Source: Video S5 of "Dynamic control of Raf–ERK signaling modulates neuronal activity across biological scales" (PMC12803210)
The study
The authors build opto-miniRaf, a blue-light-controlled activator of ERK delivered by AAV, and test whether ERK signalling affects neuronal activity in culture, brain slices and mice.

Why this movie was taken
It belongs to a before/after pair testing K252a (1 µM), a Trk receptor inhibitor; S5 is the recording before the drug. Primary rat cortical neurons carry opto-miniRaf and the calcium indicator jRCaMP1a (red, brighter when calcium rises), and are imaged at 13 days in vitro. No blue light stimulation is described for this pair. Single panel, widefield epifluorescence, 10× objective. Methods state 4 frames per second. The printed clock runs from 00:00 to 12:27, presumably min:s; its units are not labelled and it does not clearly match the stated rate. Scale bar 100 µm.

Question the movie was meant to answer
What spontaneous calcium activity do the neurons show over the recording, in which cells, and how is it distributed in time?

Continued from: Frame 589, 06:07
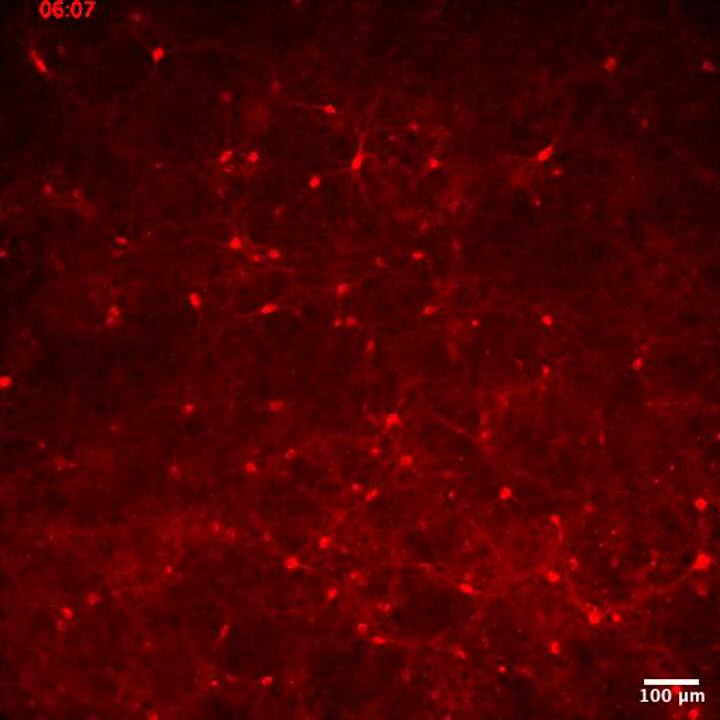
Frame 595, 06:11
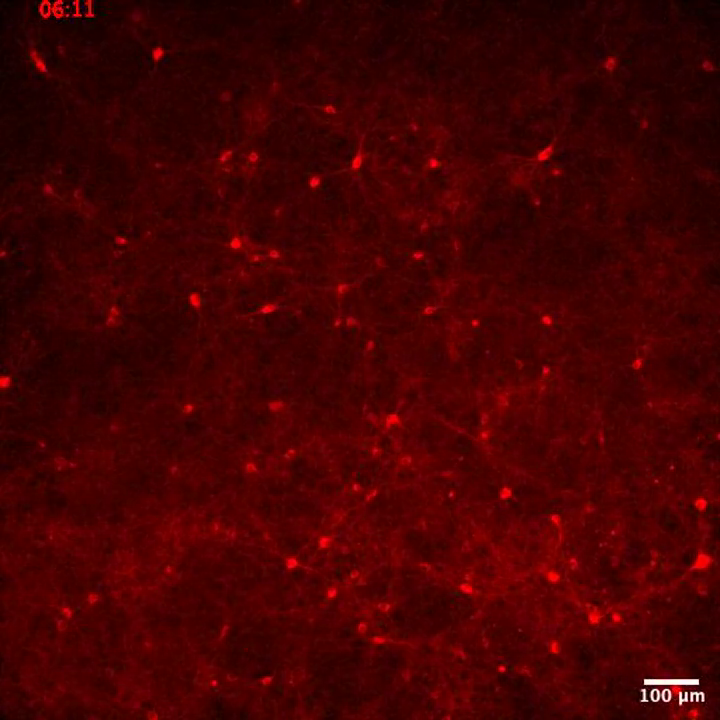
The shared burst has stopped, and the recruited neurons are clearing calcium without a second discharge. jRCaMP1a changes little by 06:09, then falls clearly by 06:10 and further by 06:11 in the neuropil and many somata. The spindle-shaped upper-centre neuron loses most of its dendritic signal while its soma stays fairly bright, as expected if thin processes clear calcium faster. The signal holds for a couple of seconds before it falls, longer than after the 02:19 burst, which suggests that firing lasted longer this time.

Recruited cells near the centre, at upper left and in the lower left dim too. In the lower-centre cluster, one soma fades almost into the haze while the star-shaped neuron just above it barely changes, so bleaching over these few seconds cannot explain the loss. The steady neuron may have high resting fluorescence or still hold calcium. The recurrent lower-right cell keeps fading, with its curved dendrite less distinct, so it does not appear to restart the network.

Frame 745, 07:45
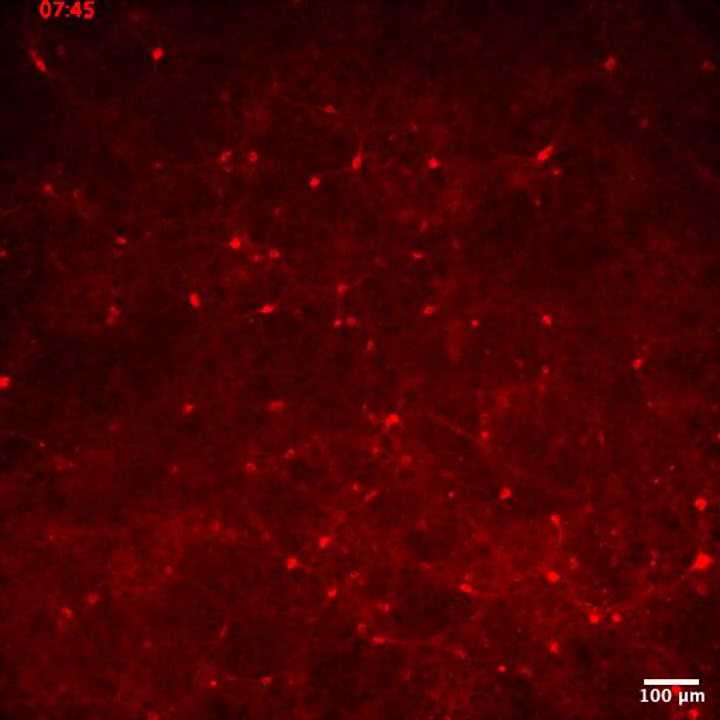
The network pauses for most of a minute and then discharges repeatedly, with different groups taking turns. After the 06:07 burst only small rises occur until 06:57, when about a fifth of the 100 brightest somata brighten, nearly half of them in the lower right half-field. Wider bursts follow at 07:03 (42 somata), 07:13 (47) and 07:41 (44), with a smaller one at 07:30.

The groups differ. At 07:03 the spindle-shaped neuron and its neighbour rise sharply while the soma just below the star-shaped neuron stays low; at 06:57 and 07:13 that soma lights up and the upper pair barely responds. Its two transients are separate, each gone within a few seconds. The cells within a group probably share excitatory input, and the lack of response in the other group may mean it is still depressed from its own recent discharge.

The star-shaped neuron stays bright throughout, so clearance explains its neighbour's falls better than bleaching. By 07:45 almost no soma is still elevated, and several at upper left and lower centre are again rings around dark nuclei. This fits low cytoplasmic calcium, with some slow bleaching.

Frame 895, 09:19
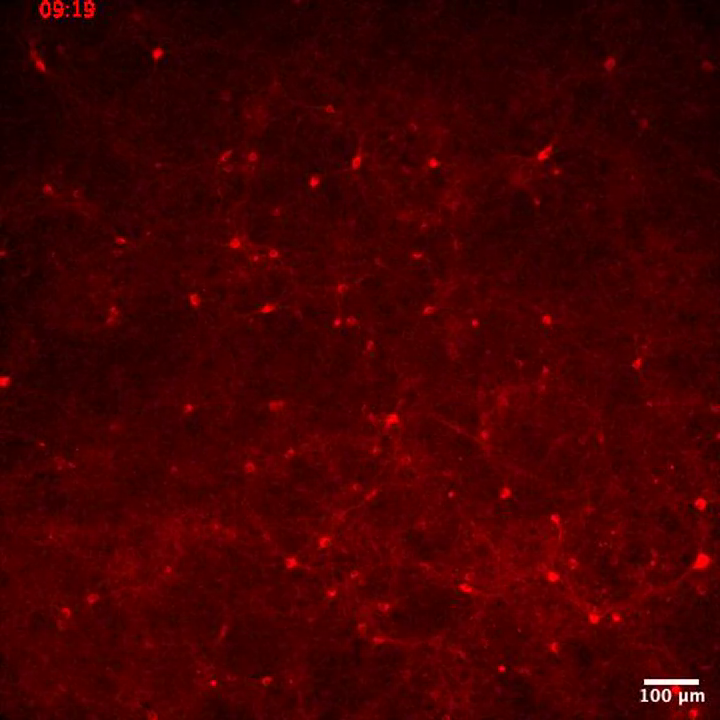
The network bursts at 08:00 and again, more widely, at 08:18, before activity thins out. At 08:00 about half of the 100 brightest somata rise, and at 08:18 again about half, from the upper-left and upper-centre cells to the lower clusters. The spindle-shaped neuron brightens with its dendrites in both, and fires once more between them, at 08:07, with its neighbour. Smaller shared rises follow at 08:31, 08:40 and 09:08, separated by a quiet stretch from about 08:57 to 09:05. Each gain fades within several seconds, as expected for a brief discharge followed by calcium clearance.

The soma just below the star-shaped neuron joins at 08:00 and 08:18, so it takes part in these wide bursts as well as in those of the lower group; its recovery shows that its earlier fading was not simply bleaching. The star-shaped neuron stays bright with no clear transient.

At 09:19 few somata are elevated and the neuropil is slightly dimmer than at 07:45. Slow bleaching probably adds to this difference, but the smaller bursts suggest that excitation is also reaching fewer cells.

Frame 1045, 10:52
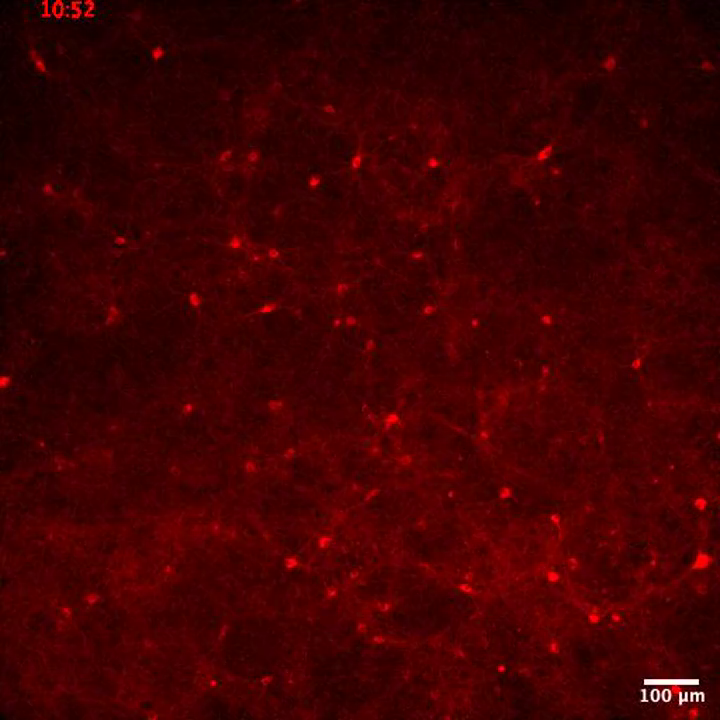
The network is in a long lull, broken by two small upper-centre events and one wide burst. For more than a minute after 09:08 no burst recruits as many as 30 of the 100 brightest somata. A small rise comes at about 09:41. At 10:03 the spindle-shaped neuron with its upward dendrite, its neighbour with the leftward process and about 20 other somata brighten, and most of this gain is gone within about 12 s, as expected when firing stops and calcium is cleared. A bright rounded soma close to them barely changes, which argues against brighter illumination. The spindle-shaped cell and its neighbour have now risen together many times, so they probably share excitatory input or belong to the same recurrent circuit.

At 10:26 a wider burst recruits 43 somata across the field, most strongly near the centre and in the lower right, and this time the spindle-shaped neuron hardly takes part. The long pause may have let synapses recover enough for excitation to spread.

By 10:52 almost no soma is elevated, and the neighbour's soma and several lower-centre cells are dim, probably from clearance plus some slow bleaching.

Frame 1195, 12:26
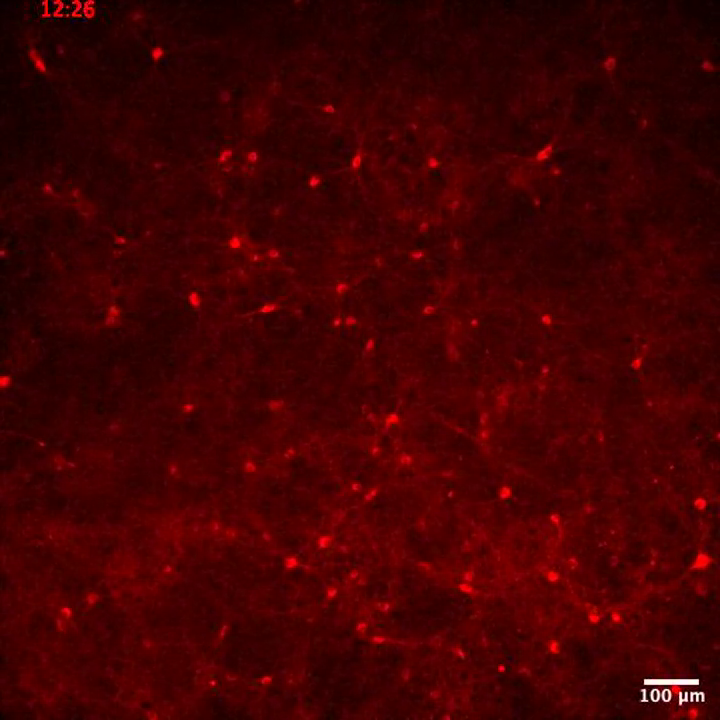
After a quiet start the network bursts in two runs, and it is partway through the second as this interval ends. Little happens until about 11:13. Shared rises then come at 11:18 (35 of the 100 brightest somata), 11:28 (43) and 11:47 (30), followed by another lull from about 11:55. The spindle-shaped neuron joins at 11:18, and the short-process lower-right neuron fires at about 11:21 and 11:47.

The final run comes in three steps. At 12:18 the spindle-shaped neuron and its neighbour brighten with about 25 other somata; at 12:23 the soma below the star-shaped cell and others around it light up as the first group fades; at 12:26 upper-left somata rise again. The steps suggest that excitation passed from one group of neurons to another over seconds, though common input at staggered times could look the same. Slow bleaching cannot explain these gains, and the star-shaped neuron stays level, which argues against brighter illumination.

Across the recording, bursts are frequent but irregular and partial, about 5 to 77 s apart on the clock, and they are denser in the first five minutes than later. Single neurons also fire on their own schedule.

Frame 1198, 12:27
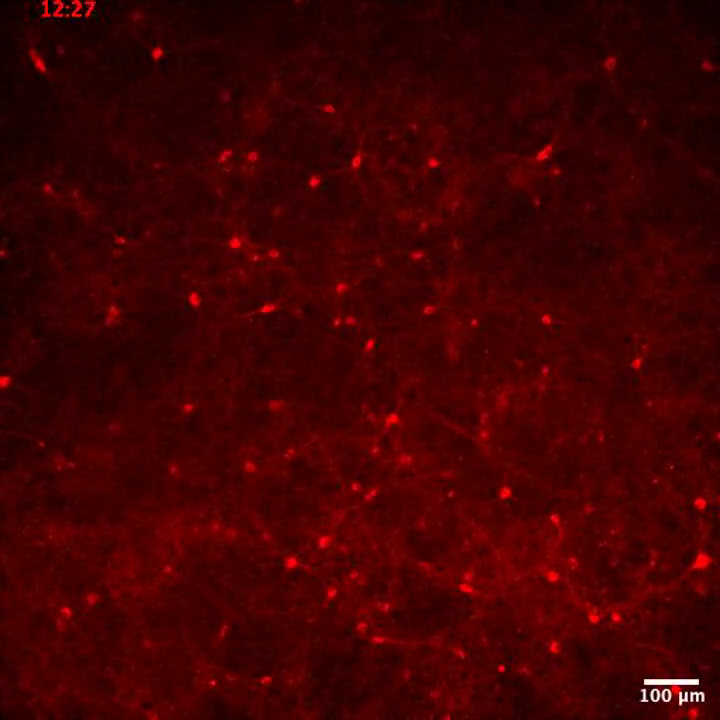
The network ends the recording clearing calcium from its last run of partial bursts. Over this final second jRCaMP1a signal falls in the neuropil and in many recruited somata: the soma below the star-shaped neuron, which peaked at about 12:23, loses roughly half of its remaining gain, and upper-left somata that had just risen fade too. The star-shaped neuron and the other steadily bright cells hold, so this is clearance and not a loss of light. Two small somata near the centre brighten against the trend, so single neurons are still starting to fire as the shared event ends.

The recording therefore closes on an active network. If this is the K252a recording, blocking Trk receptors for several minutes has not stopped these neurons from firing together, which suggests that Trk signalling is not needed from moment to moment for such bursts. The movie does not show that the drug reached its target, and K252a also inhibits other kinases, so a change in burst rate could not be assigned to Trk from this recording alone.

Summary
These cortical neurons form a recurrent network in which shared excitation recruits separated cells, probably through glutamatergic synapses. Calcium entering through voltage-gated channels and NMDA receptors would raise jRCaMP1a signal quickly; slower clearance and indicator unbinding would prolong its decay.

Recording probably begins during the decay of a burst. About 37 shared bursts follow, each recruiting 30 to 63 of the 100 brightest somata, rising within about 1–2 s and in most strong cases halving in about 2.5 s on the clock. The widest are at 00:07, 02:19, 02:37, 06:07 and 08:18. They come 5 to 77 s apart (median about 14 s) and are denser early: 22 in the first 5 min, 15 in the remaining 7.5 min.

Recruitment is always partial. Some bursts favour the spindle-shaped upper-centre neuron and its neighbour, others a lower-centre group, and a few join both. A lower-right neuron lights its soma and long dendrites around 01:02, 02:01, 02:50, 03:27 and 06:05, sometimes before a shared burst and sometimes after it. About a quarter of the measured somata, including the star-shaped neuron, rarely or never show a clear transient. Baseline drifts down, probably mainly from bleaching.

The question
The movie answers much of this. The neurons show frequent, irregular, partial bursts shared across the field, plus transients in individual neurons. Burst counts depend on the threshold chosen: here a burst needed 30 of 100 somata to rise by at least 6% of baseline after local neuropil was subtracted, against a chance maximum of about 25. Clock units are unconfirmed; if the stated 4 frames per second is right, true intervals are about 0.4 of the clock's.

This is probably the recording after K252a (S6), not the one before. The file that is then S5 shows the same field and, measured the same way, 23 bursts against 37 here. Bursting therefore clearly persists, and may have increased, with the drug. One field, possible differences in focus and handling, and no vehicle pair for this culture mean a K252a effect cannot be established.

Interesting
1. The network discharges in partly separate groups. The spindle-shaped neuron rises within about a second of its neighbour in 21 of its 22 clear steps (about 8 expected by chance), and their correlation stays at 0.45 after the common signal is removed. In the matched recording of the same field it is only about 0.1, so the grouping may depend on network state more than on fixed wiring. Other cultured networks also show sub-populations that propagate within synchronized bursts in a state-dependent way [PMC4815764]. Confidence is moderate. Longer recordings and paired patch recordings could test it.

2. More bursts occur here than in the matched recording, although blocking Trk signalling might be expected to lower excitability. Off-target kinase inhibition, reduced inhibition, medium handling or slow drift are possible. Confidence is low. Vehicle-treated sister cultures and a TrkB-specific blocker, with counts from many fields and a check of Trk phosphorylation, would separate them.

3. Many somata, including the star-shaped neuron, stay bright with little visible response. Their steadiness is fairly certain; its cause is not. Some lie near the top of the display range, which would hide small rises. High indicator expression, raised resting calcium, aggregated indicator or an inhibitory identity are also possible. Calcium-free medium and ionomycin would give minimum and maximum signal, a co-expressed reference fluorophore would report expression, and GAD67 staining would identify inhibitory cells.

